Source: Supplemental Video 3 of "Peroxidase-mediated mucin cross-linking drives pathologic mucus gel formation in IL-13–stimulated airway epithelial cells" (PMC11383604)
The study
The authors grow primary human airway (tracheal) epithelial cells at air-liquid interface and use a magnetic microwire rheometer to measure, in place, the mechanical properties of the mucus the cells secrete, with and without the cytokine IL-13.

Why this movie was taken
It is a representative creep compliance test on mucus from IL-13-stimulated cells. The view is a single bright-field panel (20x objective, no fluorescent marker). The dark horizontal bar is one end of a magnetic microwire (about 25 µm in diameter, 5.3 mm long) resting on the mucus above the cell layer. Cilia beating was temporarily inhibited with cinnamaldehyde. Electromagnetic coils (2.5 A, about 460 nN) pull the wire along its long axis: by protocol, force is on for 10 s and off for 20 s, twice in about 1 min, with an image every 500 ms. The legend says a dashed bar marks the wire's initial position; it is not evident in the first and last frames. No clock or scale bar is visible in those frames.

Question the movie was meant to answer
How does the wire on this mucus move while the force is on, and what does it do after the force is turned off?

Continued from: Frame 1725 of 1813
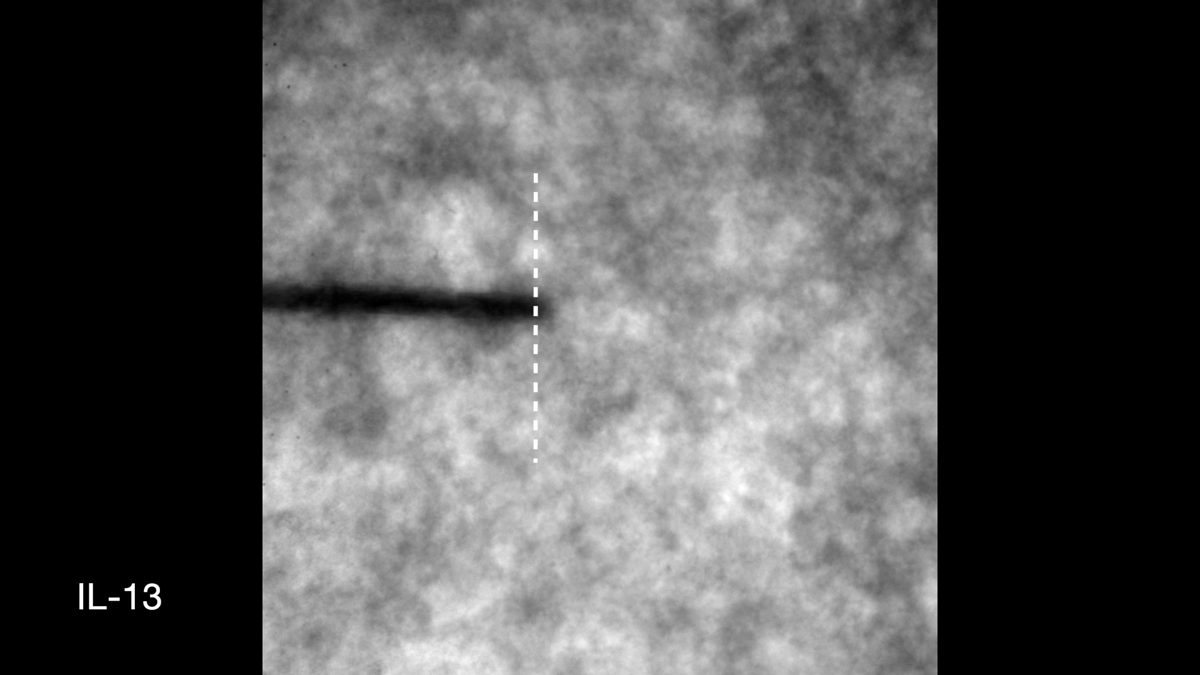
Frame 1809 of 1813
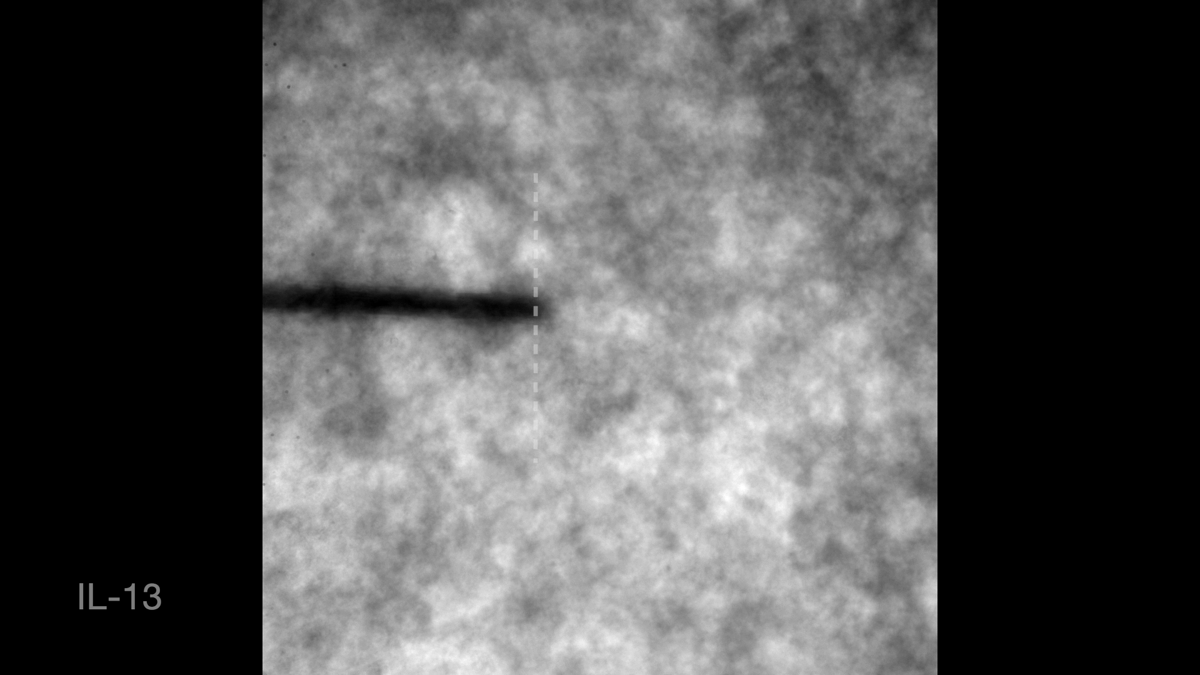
The IL-13 mucus is still recoiling about 5 s after the second release. Over the last 2.8 s or so the wire tip returns another 1 to 2 µm, ever more slowly, and the cell-layer texture stays in register. The mucin network has given back most of its stored strain and is still giving back more.

The tip lies about 1.5 to 4 µm past its start. At this stage after the first pull it lay nearly as far out, only about 0.3 to 1 µm closer, and it then went on to return almost completely. The remainder is therefore probably mostly delayed elastic strain. A little flow, re-formed contacts or slip from the second pull cannot be excluded, because the movie ends well before a 20 s rest would.

Across both cycles, the mucus behaved as a viscoelastic solid: a prompt step, slowing creep, then a rapid snap and slow recoil, complete in the one rest that was filmed in full. Without an untreated comparison here, none of this can be credited to IL-13.

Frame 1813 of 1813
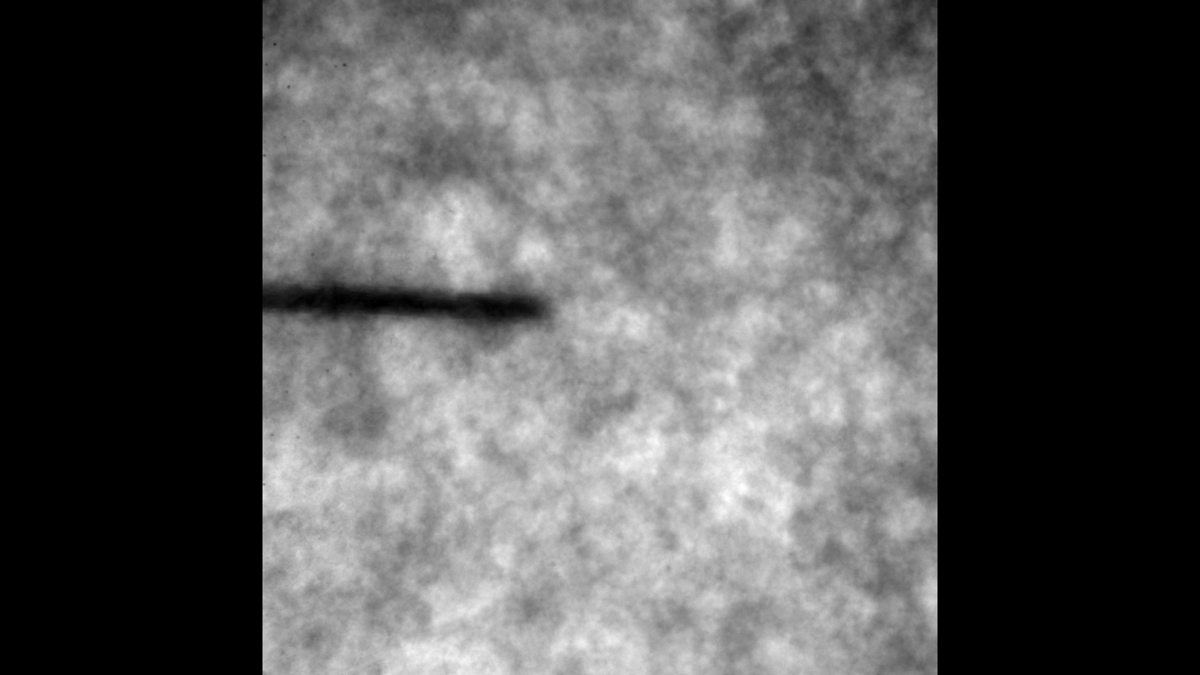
The IL-13 mucus does not visibly change as the movie ends: the wire tip and the cell-layer texture hold their places, and only the label and start line have been removed. The interval lasts about 0.1 s, less than the 500 ms between images, and repeats one exposure, so it adds no evidence that recoil is complete.

The gel's answer to the test therefore stands as before. Under force the wire jumps forward and then creeps ever more slowly; after release it snaps back and then returns slowly, probably because the stretched mucin network gives back stored strain against fluid drag and chain friction. The two cycles agree to within about 5% in total advance. With the line gone, the tip clearly lies about 3 to 4 µm ahead of its opening position. Since the first cycle returned almost fully from a similar point, this is probably recovery cut short rather than lasting flow or slip.

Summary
Airway epithelial cells are coated in mucus, a hydrated mucin gel that must hold together yet yield enough to be cleared. Here a magnetic microwire shears the mucus of IL-13-stimulated cells. A new image appears about every 15 frames, so at 500 ms per image the roughly 60 s movie runs at the pace of the test.

The mucus stayed undeformed until about 15 s. It then yielded by roughly 3 to 6 µm within one image (scaled to the 25 µm wire; the range reflects the blurred tip) and crept ever more slowly, reaching 10 to 14 µm without a plateau. At about 25 s it snapped back 5 to 6 µm. Recoil then continued, ever more slowly, through the whole 20 s rest and brought the tip to within about 0.3 µm of its start. The same sequence began at about 45 s, with recoil from about 55 s that was still under way when the movie ended.

The mucin network probably stretched and stored nearly all the strain, while fluid drag and chain friction delayed part of its release. The second advance was only about 5% larger than the first, so the gel did not markedly soften.

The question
While force is on, the wire jumps forward along its axis, then creeps with slowing speed, still at about 0.4 µm/s at the end of each pull (frames 469–753 and 1365–1653). After release it snaps partway back, then recoils slowly; in the one full rest it returns almost completely (frames 769–1353), and in the second it is cut off after about 5 s (frames 1665–1809).

The movie answers this clearly, although switching times are inferred from the motion. Frames 1 and 1813, both without the line, show the tip ending about 3 to 4 µm ahead of its start. This is unfinished recoil rather than proof of lasting displacement: the first cycle stood nearly as far out at the same stage. Nearly full recovery marks a viscoelastic solid. In intestinal cultures, mucus was softer and recovered only partly once extracted from its cells [PMC11078553]. In the paper's companion control movie, a weaker current (0.6 A against 2.5 A) moved the wire roughly ten times as far, and about a third of that advance remained after the same rest. One example of each suggests a stiffer, more solid-like gel after IL-13 but cannot establish it.

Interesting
1. Creep was still advancing steadily at the end of each pull, as if the gel were flowing, yet after the first pull almost all of it reversed over 20 s. Slow elastic modes, perhaps long mucin chains anchored to the cells, can pass for flow in a 10 s test. I am confident of the recovery, less so of its cause. Longer pulls, and mucus freed from its cells, would separate slow elasticity, flow and anchoring.

2. The wire moved sideways along with its advance, by about 5 µm in all, and came back with it. An off-axis pull is likeliest, since the wires in the control movies also moved sideways; uneven mucus anchoring is possible. The shift is clear, its cause uncertain. Rotating the culture relative to the coils would help: a shift that turns with the culture implicates the mucus.

3. The mottled texture beside the wire did not clearly follow it, moving at most a few tenths of a µm. Shear may be confined to a thin layer, or the texture may come mainly from cells below, hiding mucus movement. My confidence in either is low. Fluorescent mucin or beads imaged at several depths would map the strain.

